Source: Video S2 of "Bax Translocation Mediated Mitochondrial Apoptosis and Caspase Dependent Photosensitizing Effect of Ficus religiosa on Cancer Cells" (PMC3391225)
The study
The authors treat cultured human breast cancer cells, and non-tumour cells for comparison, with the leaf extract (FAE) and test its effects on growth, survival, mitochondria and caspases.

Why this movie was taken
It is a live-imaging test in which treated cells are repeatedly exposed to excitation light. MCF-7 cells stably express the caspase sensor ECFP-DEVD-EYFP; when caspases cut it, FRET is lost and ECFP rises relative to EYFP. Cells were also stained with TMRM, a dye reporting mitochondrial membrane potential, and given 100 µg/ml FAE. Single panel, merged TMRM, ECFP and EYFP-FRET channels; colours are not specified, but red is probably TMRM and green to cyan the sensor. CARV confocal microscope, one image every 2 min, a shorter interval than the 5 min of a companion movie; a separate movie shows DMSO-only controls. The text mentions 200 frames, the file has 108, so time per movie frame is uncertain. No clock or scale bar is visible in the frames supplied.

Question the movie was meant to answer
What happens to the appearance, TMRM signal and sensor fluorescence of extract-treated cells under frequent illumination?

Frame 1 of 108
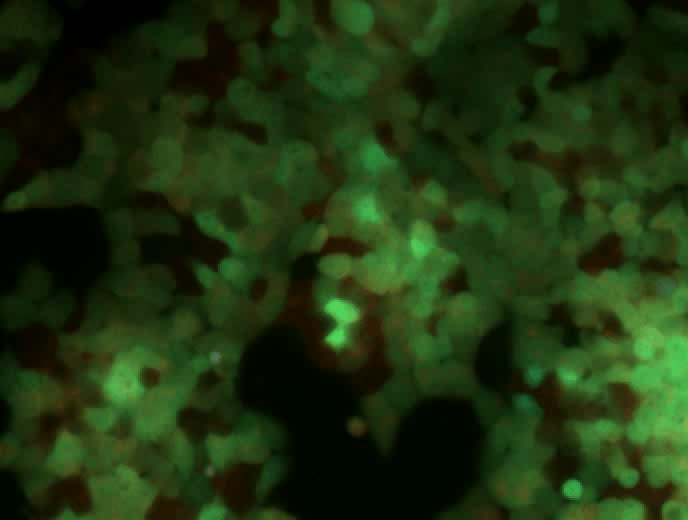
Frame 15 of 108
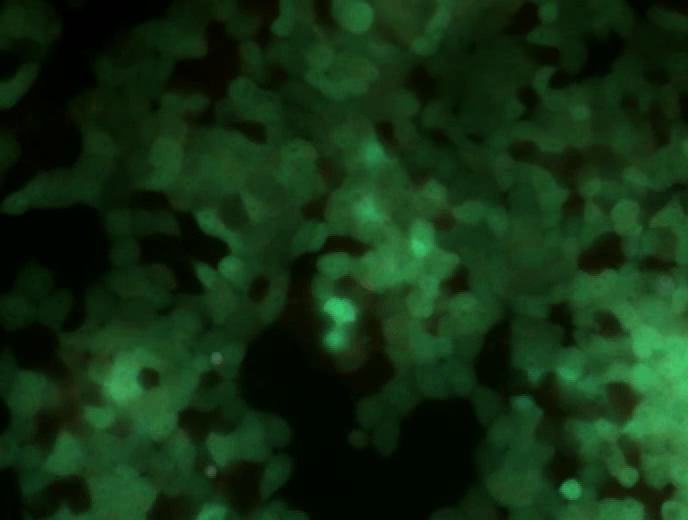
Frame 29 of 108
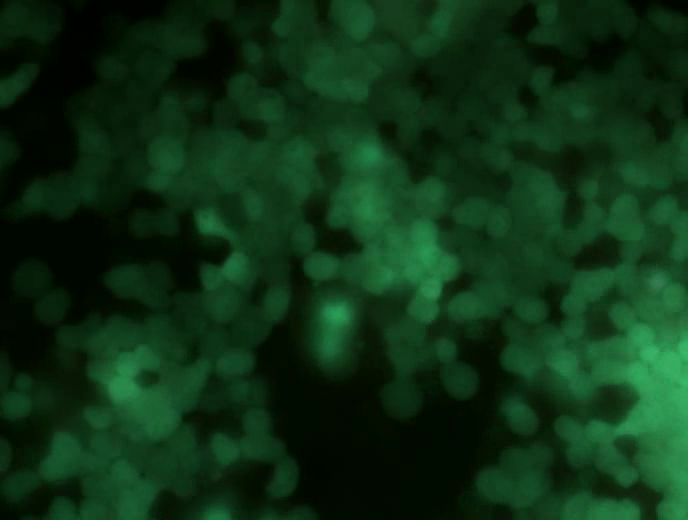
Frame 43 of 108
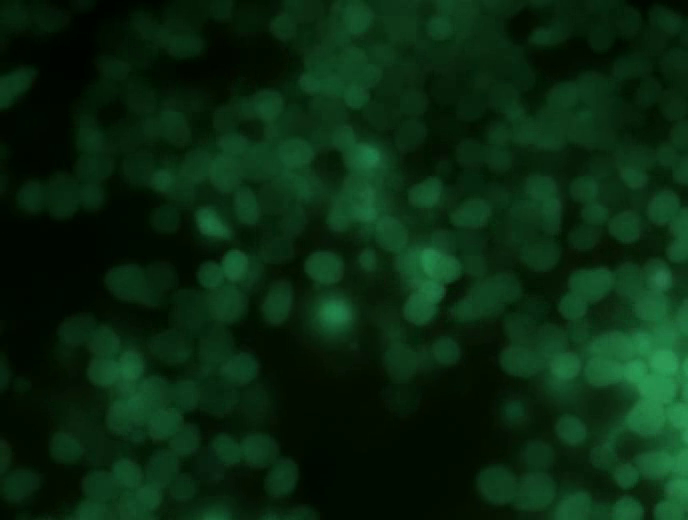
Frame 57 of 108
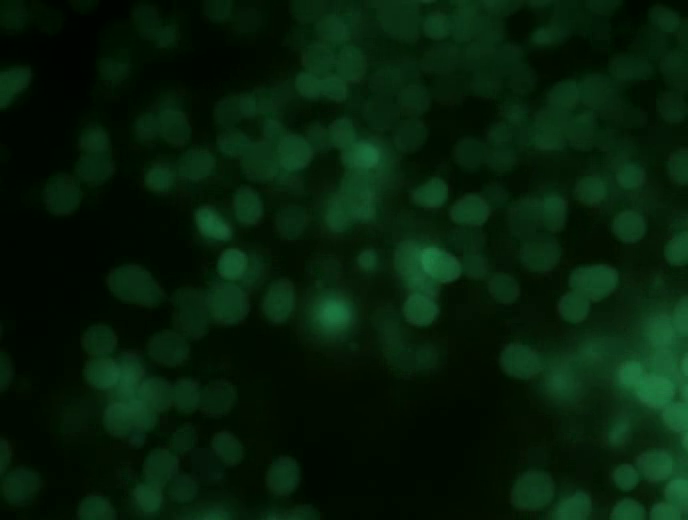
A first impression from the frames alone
A shared, synchronous TMRM collapse is followed by widely staggered single-cell sensor loss. Seen: TMRM fades almost uniformly over frames 1 to 29 (about three-quarters lost). Sensor loss then runs cell by cell from about frame 18 to the end, so cells with similarly timed dye loss die up to about 80 frames apart. Each loss is often a long plateau followed by a drop within a few frames. Known: in apoptosis, depolarization is usually abrupt within each cell and staggered between cells, whereas plasma-membrane failure after bioenergetic or oxidative injury can depend on a threshold. Inference: mitochondrial failure may be a common insult set by dose, while time to lysis depends on each cell's reserve (glycolytic ATP, antioxidants, membrane repair). The variable wait between the two steps is the unexplained quantity.

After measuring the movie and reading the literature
Dye fades together; cells lose sensor separately
In one movie of leaf-extract-treated cancer cells under repeated light, a red dye that already looks spread through the cells fades across the field together, while 72 clearly traceable cells lose their fluorescent protein one by one over a wide span of later frames.

What cannot be decided comes first. No dye for broken membranes, no interrupted light, no dark or unstained extract control and no replicate exist here, so the causes below are inferred.

Seen: MCF-7 cells with a caspase sensor and TMRM were imaged in a light-sensitising leaf extract. After crosstalk removal, 88% of red is gone by frame 29, with patch half-times of frames 9 to 17. Of 232 tracked sites, 72 passed a strict test for one clean green drop; these fell between frames 14 and 98, and 36 of them with similar red half-times spanned frames 14 to 95. A loose test finds a drop in 149 of 232. The other extract movie repeats this (65 of 162 sites); the DMSO movie shows neither step.

The reader's interpretation holds only in part. First, the red fade may not be the collapse. In DMSO cells red outlines mitochondria; in this movie it already looks smooth at frames 2-5 with equal green texture. Cells were moved from 200 to 20 nM TMRM, so clearance of released dye is my preferred reading. The other extract movie is less clear on this, and bleaching or extract pigment remain possible.

Second, light exposure, already named by the authors, accounts for typical sensor loss. Field green falls to about 75% at frame 45 here and 74% at frame 43 in the 5-min movie, but at about 210 min to 23% and 74%. Traced medians agree (49 and 48 frames; eight settings). The match is imperfect: 33% against 20% remains at frame 85. The red half-loss does not follow frames (12.1 against 3.7) and does not match minutes exactly either (22 against 13).

Against a clean separation of steps: red half-time correlates weakly with drop time here (rho 0.21 to 0.35), though not in the other movie (-0.07). Initially dimmer cells and cells near the top drop later (rho about -0.3), so thickness or local light may explain part of the spread. Haze may narrow the red spread. Some cells fade in place, others move or blur; I did not count them, so 'lysis' is unproven. ATP, antioxidant and repair reserves were not tested.

Depolarisation followed by membrane failure is known for chlorin photosensitisers, and staggered permeabilisation for photodynamically treated bacteria. What is left is paired single-cell timing in two movies: a new case of a known kind, and a lead. Stopping the light after the red fade would test it.

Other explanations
A. Real shared depolarisation during f1-29 (reader and authors): about 25%. For: only with extract. Against: red diffuse from f2; graded fade.
B. Bleaching of TMRM: about 12%. For: smooth, shared. Against: DMSO red loses only 17% under stated same settings; S1 fades faster per exposure. Diffuse dye beside a sensitiser may bleach faster, so not excluded.
C. Early red partly extract pigment: about 8%. Acetone leaf extract, diffuse red; no unstained extract control, red filter of this instrument unknown. Cannot be tested.
D. Sensor bleaching or caspase cleavage as cause of the drop: under 5%. Against: cell-by-cell drops, stable DMSO green. Blue/green rises 0.36 to 0.48 by f25 in S2 but not in S1 (0.31 to 0.26 at f25), so some early ratio change in S2 remains unexplained.
E. Detachment or defocus instead of leakage. Some cells fade in place to a ghost, others shift or blur (one 16-frame crop). I did not count them, so the share is unknown.
F. Haze makes red look shared. Green drops are resolved in the same ROIs, but haze could still narrow the red spread and weaken the correlation; not excluded.
G. Position or thickness: later drops in initially dimmer cells (rho -0.31 with green, -0.29 with red) and nearer the top (rho -0.32) in S2 (n=149); in S1 -0.19, -0.21 and -0.16 (last ns) (n=113). Part of the spread may be light dose or overlap, not cell reserve.

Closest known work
Nearest for the biology: PMC2939899 (opened, passages): chlorin e6 derivatives and light; potential drop, then PI entry in 3-4 min, 76% positive at 5 min. Same order; no long staggered wait.
Nearest for the timing: PMC13628624 (opened, passages): photodynamically treated bacteria, sigmoid fits, staggered PI onset (e.g. IQR 23-73 min). Same kind of measurement; no mitochondria, not mammalian.
PMC3391225 (source, opened): same order and frame-number rule; no single-cell timing.
PMC10288265, PMC2363852, PMC5808065 (opened, passages): photodynamic membrane permeabilisation or depolarisation, population or fixed-time; the last notes doses at which cells 'do not die simultaneously'.
PMC8533469, PMC9146742, PMC6009383 (abstract only): TMRM or CMXRos with light can itself depolarise or kill.
Left as new: paired single-cell red-fade and sensor-drop times in extract-treated MCF-7 cells, and the different frame scaling of the two steps in two movies.

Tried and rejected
Raw red as TMRM: rejected for crosstalk. DMSO showing the same dye loss (the reader's refuter): not so, -17%; light equality rests on the Methods. Red loss predicting drop time: weak positive in S2 in all three analyses, none in S1 (rho -0.006, -0.09, -0.07). Neighbours dropping together: rho 0.11 (p=0.17) in S2 but 0.24 (p=0.01) in S1, so some local coupling or overlap is possible. Equal 10-min drop width in both movies: not robust, S2 is longer in eight of eight settings even when resampled to 5 min (p 0.03 or less); S1 widths are only about 2 frames, near the sampling limit. Defocus as cause of diffuse red: green texture equal. Repeated frames in DMSO: pattern correlation declines 0.99 to 0.90, shift 1 px at most. Searches found no paired mammalian single-cell timing; they cover open titles and abstracts only. Not done: count of ghosts v detached cells, local light dose, blind hand-scored drop times.

